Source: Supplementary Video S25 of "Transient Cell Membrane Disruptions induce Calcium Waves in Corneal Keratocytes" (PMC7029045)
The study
The authors use a multiphoton laser to make a small tear in the plasma membrane of one corneal stromal cell (keratocyte), in culture or in human corneal tissue, and measure calcium in the other cells of the field. They test different media and drugs.

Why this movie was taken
It belongs to a drug series on cultured primary mouse corneal stromal cells in DMEM. From the order of the matching human-cell videos, the treatment here is most likely 18α-glycyrrhetinic acid (30 µM, 1 h before wounding), a gap junction blocker; the legend available for this file is cut off, so the drug is not certain. Cells are loaded with the calcium dye Cal-520-AM (green, brighter when calcium rises). The circle marks the laser target on the source cell, a 9 µm wide region hit with one 820 nm pulse at full power. Single panel, 20x objective, 1 scan per second, 50 scans (about 50 s). The first frame shown is before the visible damage; the exact time of the pulse is not stated. No scale bar or clock.

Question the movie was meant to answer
With this treatment, does calcium change in the targeted cell and in other cells after the laser pulse, and if so where, when and for how long?

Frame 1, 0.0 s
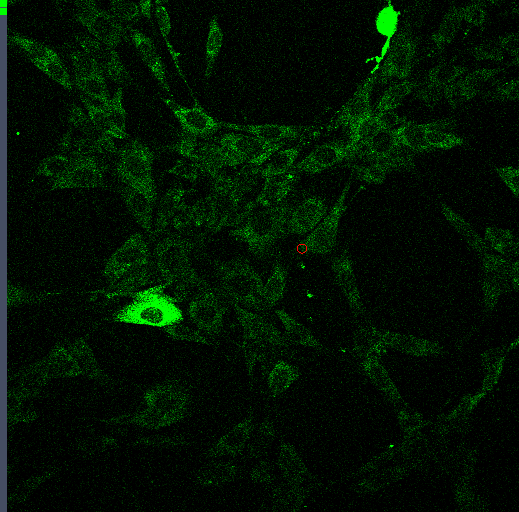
These primary mouse corneal stromal cells are at rest, holding cytosolic calcium low: Cal-520 is dim in nearly every cell of the spindle-shaped and polygonal network. Cells like these keep calcium near 100 nM, against more than a millimolar in DMEM, by pumping it out of the cell and into the endoplasmic reticulum. A membrane tear would short-circuit that gradient in the source cell. From other work, neighbours could then be recruited in two ways: through connexin gap junctions passing IP3 or calcium, or by ATP leaking from the wound and acting on P2 receptors. If the drug is 18α-glycyrrhetinic acid, as seems likely, the junctional route should be reduced, so a remaining spread would favour an extracellular messenger, although this drug has off-target effects.

The target lies at the tip or margin of a tapered cell bordering a cell-free gap, with crowded neighbours on one side and separated cells across the gap, which helps in comparing the two routes. Two cells are already bright: a spread one with a darker nucleus, and a rounded one trailing a thin process. They may have raised calcium, be unhealthy or simply hold more dye; a single frame cannot tell. Their neighbours remain dim, so no wave is evident before damage.

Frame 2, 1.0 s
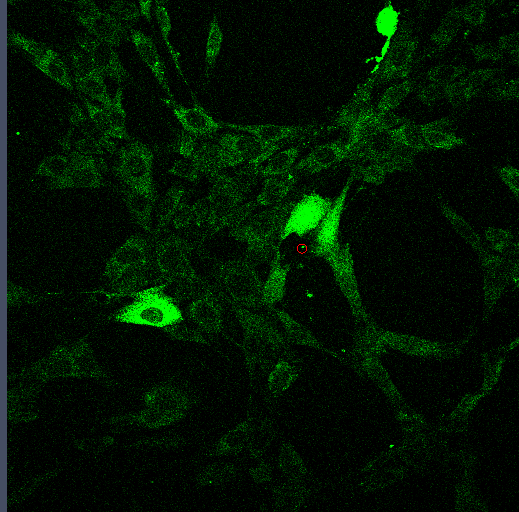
The membrane has been breached, and calcium is flooding cells around the target. The tapered cell is probably the source: the target sits on its tip, and that tip loses its Cal-520 within one scan while the rest of the cell brightens about fivefold, as expected if cytoplasm and dye escape at the tear while calcium enters. The oval cell beside it goes from dim to saturated, nuclear area included. It touches the wounded tip, so it may be damaged too, or strongly stimulated. Most of the dark pocket beside the target was already cell-free at rest; the bright cells now outline it, and the lost tip enlarges it.

An elongated cell beyond the tapered one and a cell across the pocket roughly double, while crowded cells farther back stay dim. A branched cell at the elongated cell's far end also rises, by more than half in its side arm, about 130 µm from the target if the circle is 9 µm wide. ATP could cross a few tens of micrometres in a second, but diffusion over 130 µm would probably take nearer ten. Mechanical stress from the pulse or fast conduction along the touching cells fits that arm better, unless scanning paused for the pulse. The two initially bright cells show no clear change.

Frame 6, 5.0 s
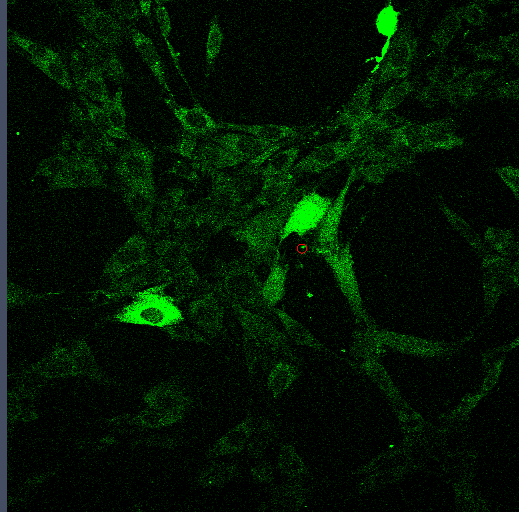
Calcium is now handled differently in each cell around the wound. The tapered cell, probably the torn one, peaks at 1 s and by 5 s has lost about half of its rise, fastest in the broad end beside the target. Pumps and resealing could contribute, but dye escaping through the tear fits a loss that is strongest next to the wound. The oval cell stays saturated for all four seconds, so its calcium load still outruns its pumps, although saturation would hide a modest fall.

Meanwhile, the elongated cell climbs steadily, and the cell across the pocket reaches a plateau by about 4 s. The crowded cell against the oval cell's far side creeps up from 1 s and then rises sharply at 5 s. This delayed recruitment is hard to explain by the pulse's mechanical shock alone and fits a messenger such as ATP triggering IP3-dependent store release, though leftover junctional coupling could also reach touching cells. The branched cell beyond the elongated one stays modestly raised, so the signal reaches well over 100 µm along that chain; other distant cells remain at rest.

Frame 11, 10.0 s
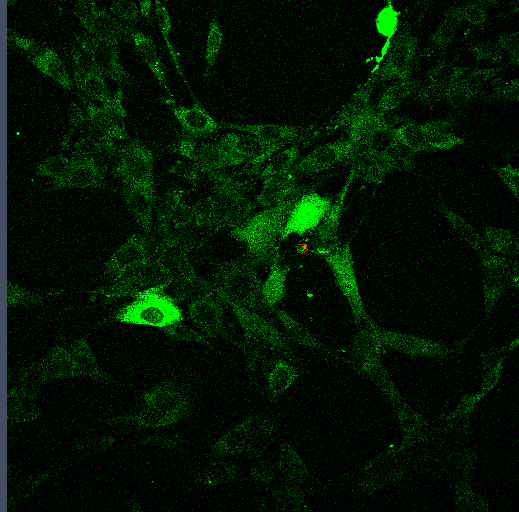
The wound response is now draining from the torn cell while a neighbour is recruited. The crowded cell against the oval cell's far side climbs to a peak at 8–9 s, nearly three times its rest level, and holds. A rise lasting several seconds suggests messenger-driven store release rather than a second tear, but because this cell touches the oval one, leftover junctional coupling remains as plausible as ATP.

The tapered cell, probably the torn one, dims toward its own resting level, with dye escape probably adding to pumping. In the same seconds bright material builds up inside the target circle, from a small spot at 5 s to about twice that signal at 10 s; it may be shed membrane, a repair patch or debris holding dye. The oval cell is still very bright, its saturated area only slightly grainier. The elongated cell climbs a little further, the one across the pocket holds, and the branched cell begins to dim. At about 10 s a spindle cell beyond the one across the pocket starts to brighten, the first sign of a second row responding. Other far cells stay at rest.

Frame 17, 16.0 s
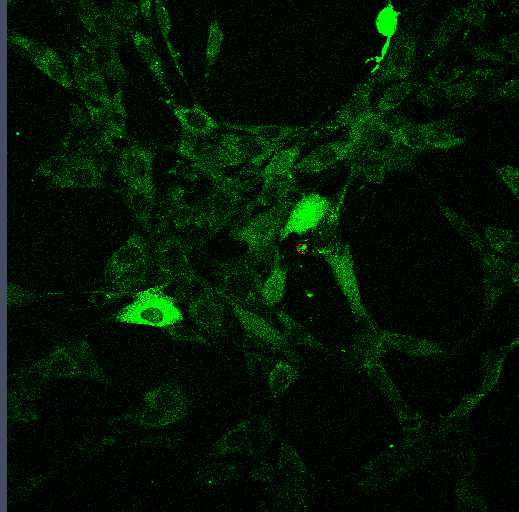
Calcium signalling is now reaching second-row cells while the first neighbours recover. The spindle cell beyond the one across the pocket leads: it rises from about 10 s, doubles by 12–14 s and is just starting to fall. On the other side of the wound, a crowded cell behind the oval one follows, rising from about 13 s and more than doubling in its centre by 16 s, nucleus included. If the circle is 9 µm wide, both lie roughly 80 µm from the target, and delays of 10–13 s fit a diffusing messenger such as ATP, plus time for IP3-dependent store release. Slow cell-to-cell relay through leftover junctions remains possible. The response is patchy, since many cells at similar distances stay dim.

The crowded cell touching the oval one fades steadily, so its rise was a transient lasting about ten seconds, probably cleared by pumps. The tapered cell's broad end has come down to its resting level, and the bright material in the target circle has stopped growing since about 13 s. The oval cell stays near saturation, so it has not recovered, and the elongated cell dims only slightly.

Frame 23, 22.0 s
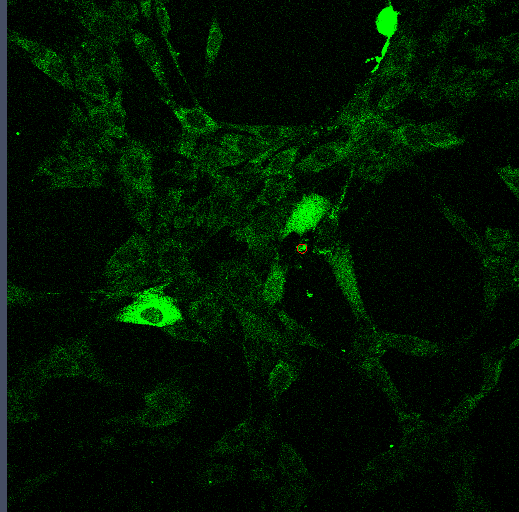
The torn cell is now emptying while its neighbours clear calcium. The tapered cell's broad end drops below its own resting brightness, leaving beaded bright remnants along its narrow end. Pumps can return calcium to rest, but because resting calcium was already low, a fall past it points to loss of dye and cytoplasm through an unsealed tear. That supports the tapered cell as the source.

The second-row cells recover together: the crowded cell behind the oval one and the spindle cell have each lost about two-thirds of their rise by 22 s. Such brief rises are expected if a short messenger pulse released stored calcium and SERCA and plasma-membrane pumps then removed it. The crowded cell touching the oval one is close to rest, and the branched cell's arm has nearly settled too. The oval cell declines slowly but remains very bright; having kept its dye, it is probably a heavily loaded or less damaged neighbour. The elongated cell loses about a fifth of its rise and the one across the pocket very little. No new cell joins, so the signal seems to be dying out, but this cannot separate ATP from leftover junctional coupling.

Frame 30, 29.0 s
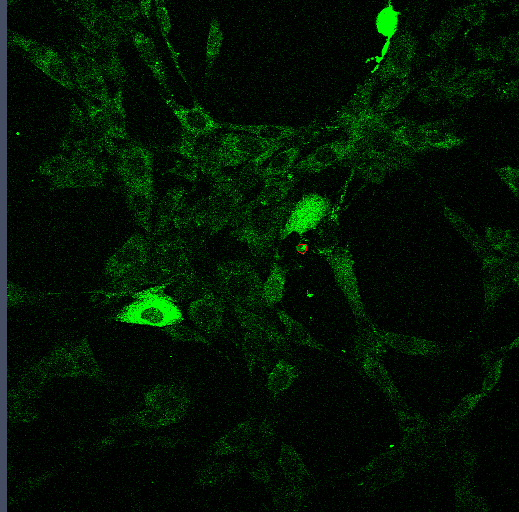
The wound response has settled into a slow tail, with calcium still high in the oval cell while most neighbours finish clearing theirs. The oval cell declines steadily, far more slowly than the recruited neighbours' transients fell. Extrusion probably only just exceeds what still enters or is released, or dye is leaking slowly; one dye cannot separate these. The tapered cell, probably the torn one, dims further below its resting level, so it shows no sign of recovering its dye.

The second-row cells complete their recovery by about 26 s. The elongated cell loses more than a quarter of its remaining rise, and the one across the pocket a smaller share, with its nuclear area beginning to look darker than its cytoplasm. Both were dim before the wound, so what remains is still a calcium response being cleared, not simply a larger dye load. No new cell clearly joins. That absence of a second round suggests the messenger has been diluted, degraded or cut off, with no sign of self-sustaining relay. The bright fragments at the elongated cell's tip fade a little, perhaps losing dye.

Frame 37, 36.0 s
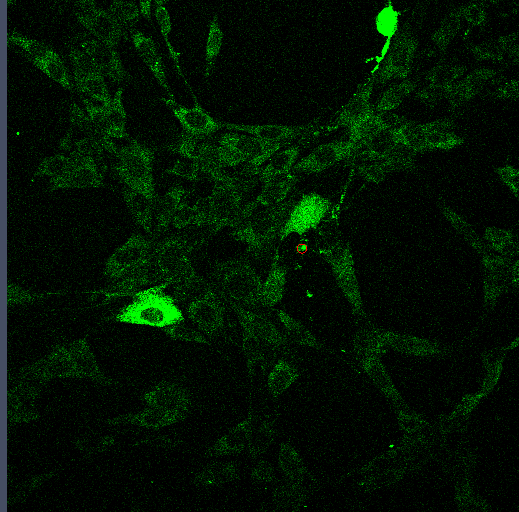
The last raised neighbours are now clearing their calcium, while the oval cell still has not recovered. The elongated cell and the cell across the pocket dim gradually and end about 20 units above their own resting level, roughly a third of their peak rise. In the cell across the pocket the dark nucleus seen at rest has returned, after being filled while calcium was high, so nuclear calcium is probably falling too. Pumps finally removing a prolonged load would explain both changes. Resting cells keep their brightness, so bleaching or focus drift is not a likely cause, though slow dye loss through damaged membrane could contribute.

The oval cell loses a little more Cal-520 signal but stays much brighter than any recovering neighbour, its nuclear area still filled, so clearance still barely outpaces its calcium load, or dye is leaking. The tapered cell, probably the torn one, stays emptied with beaded remnants. The crowded cells stay near rest and no new cell clearly joins, so the spread appears over, though this still does not identify the messenger.

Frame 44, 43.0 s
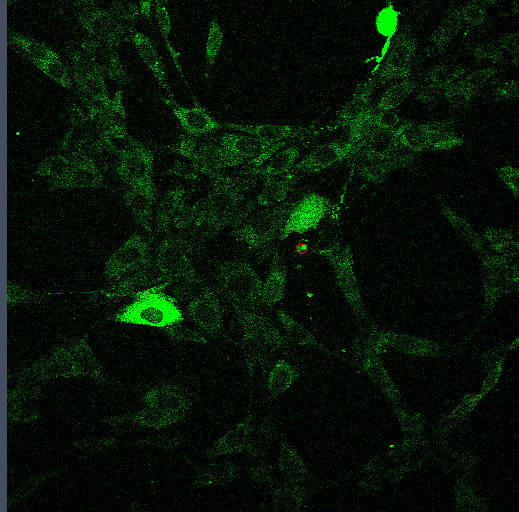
The system is in its slow tail. The oval cell still holds high calcium more than 40 s after the wound, while the responding neighbours have nearly finished recovering. Its Cal-520 signal falls only slightly and evenly, nucleus included. Its pumps are probably still working against a large load or some residual entry, though slow dye loss would look much the same. The tapered cell, probably the torn one, remains below its resting brightness, so no refilling or recovery is visible.

The elongated cell and the cell across the pocket fade a little further toward rest, and in the latter the nuclear area becomes still darker relative to the cytoplasm. Non-responding cells measured for comparison keep steady nuclear contrast, so this is more likely nuclear calcium returning to rest than a focus shift.

The crowded cells remain at rest, with no new response. No wave has restarted, and the two cells that were bright before the pulse remain unchanged.

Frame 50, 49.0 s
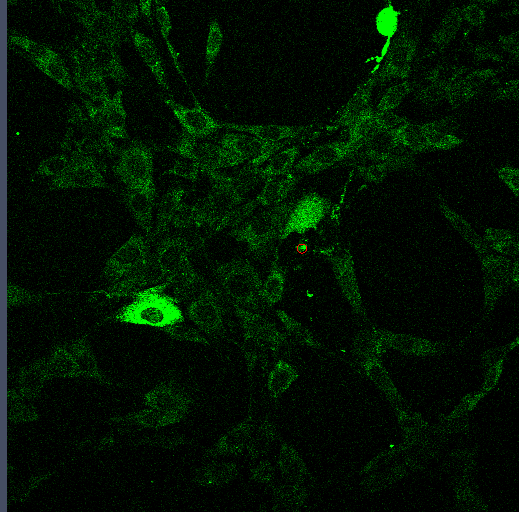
The recording ends with the oval cell still holding raised calcium about 48 s after the damage appeared. Its nuclear area stays filled, and its signal has come down by about half of the visible rise, a lower limit because its peak was saturated. Slow pumping of a large load, continued entry or dye leakage could each explain that. The elongated cell dims marginally, and the cell across the pocket is close to rest with the same nuclear contrast it had before the wound.

The tapered cell, probably the torn one, has not recovered: its broad end lies far below its resting brightness, and bright remnants persist in the target circle, in its place and along its narrow end. It probably failed to reseal in time and lost its cytosolic dye.

No new cell responds. Overall, the wound emptied one cell, left one sustained rise beside it, and drew patchy, transient neighbour responses that began within about 13 s. If junctions were blocked, the delayed responses favour a diffusing messenger such as ATP, but this movie alone cannot show how much the drug reduced the spread.

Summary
Keratocytes keep cytosolic calcium low with pumps, so a membrane tear admits calcium and can release messengers to neighbours. At 0 s most cells were at rest. By 1 s the tapered cell, on whose tip the target lay, had brightened about fivefold while losing signal at that tip; the oval cell beside it saturated, and the elongated, cross-pocket and branched cells rose less. A crowded cell touching the oval one rose sharply from 5 s, peaked at 8–9 s and was near rest by 22 s. Second-row cells followed at about 10 s (spindle) and 13 s (crowded), and recovered by about 26 s. The elongated and cross-pocket cells faded slowly to 49 s, while the oval cell declined but stayed high.

The tapered cell is probably the torn one. After 16 s its body is darker than at rest, leaving beaded remnants, and it never returns; pumping alone cannot explain that. The untreated mouse field (Video S21) shows the same pair: the cell under the target saturates, then empties to beads, while a cell beside it keeps its dye.

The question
Partly answered. Calcium rose within one scan of visible damage (0 to 1 s) in several cells around the target and in a branched cell about 130 µm away, then later in one touching cell (5 s) and two second-row cells about 80 µm away (10 and 13 s). Neighbour responses lasted from about ten seconds to over 35 s. No new responder was clear after about 13 s. The source cell's calcium cannot be followed past the first seconds because it lost dye. The two initially bright cells did not change. In the untreated field, by the same measure, a larger area responded, but its maximum reach was similar and it also had some distant rises within one scan. One field each, with different cell density and dye loading, cannot give the drug's effect. The drug is unconfirmed, and the related 18β form blocks IP3-evoked calcium release itself in endothelium [PMC9328419], so even a confirmed effect would not isolate junctions.

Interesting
First, the tapered cell empties over about 16 s while the oval cell keeps its dye for 49 s. In laser-damaged MCF7 cells, holes close in roughly 5–7 s [PMC7895973], so the tapered cell probably failed to reseal in time. I am fairly sure of the contrast, less of whether the oval cell was also torn. Propidium iodide plus a calcium-insensitive cytosolic dye would separate leakage from clearance.

Second, the response has a fast and a slow part. The branched cell rises within a scan, too far for ATP diffusion, while the second row waits 10–13 s. In cultured astrocytes, a rapid gap-junction phase near the source and a slower ATP phase farther out were separated with drugs [PMC5640625]. Here the fast part could instead be mechanical, or a scanning pause for the pulse; confidence is low. Faster imaging with apyrase and a confirmed junction blocker would help.

Third, the cross-pocket cell has a dark nucleus at rest, a filled one from 1 to about 17 s, and its resting contrast again by 49 s. Nuclear calcium probably rises and clears with the wound signal, perhaps influencing transcription. Confidence is moderate; two non-responding cells kept steady nuclear contrast, which makes a focus shift unlikely. A nuclear-targeted ratiometric calcium sensor could test this.

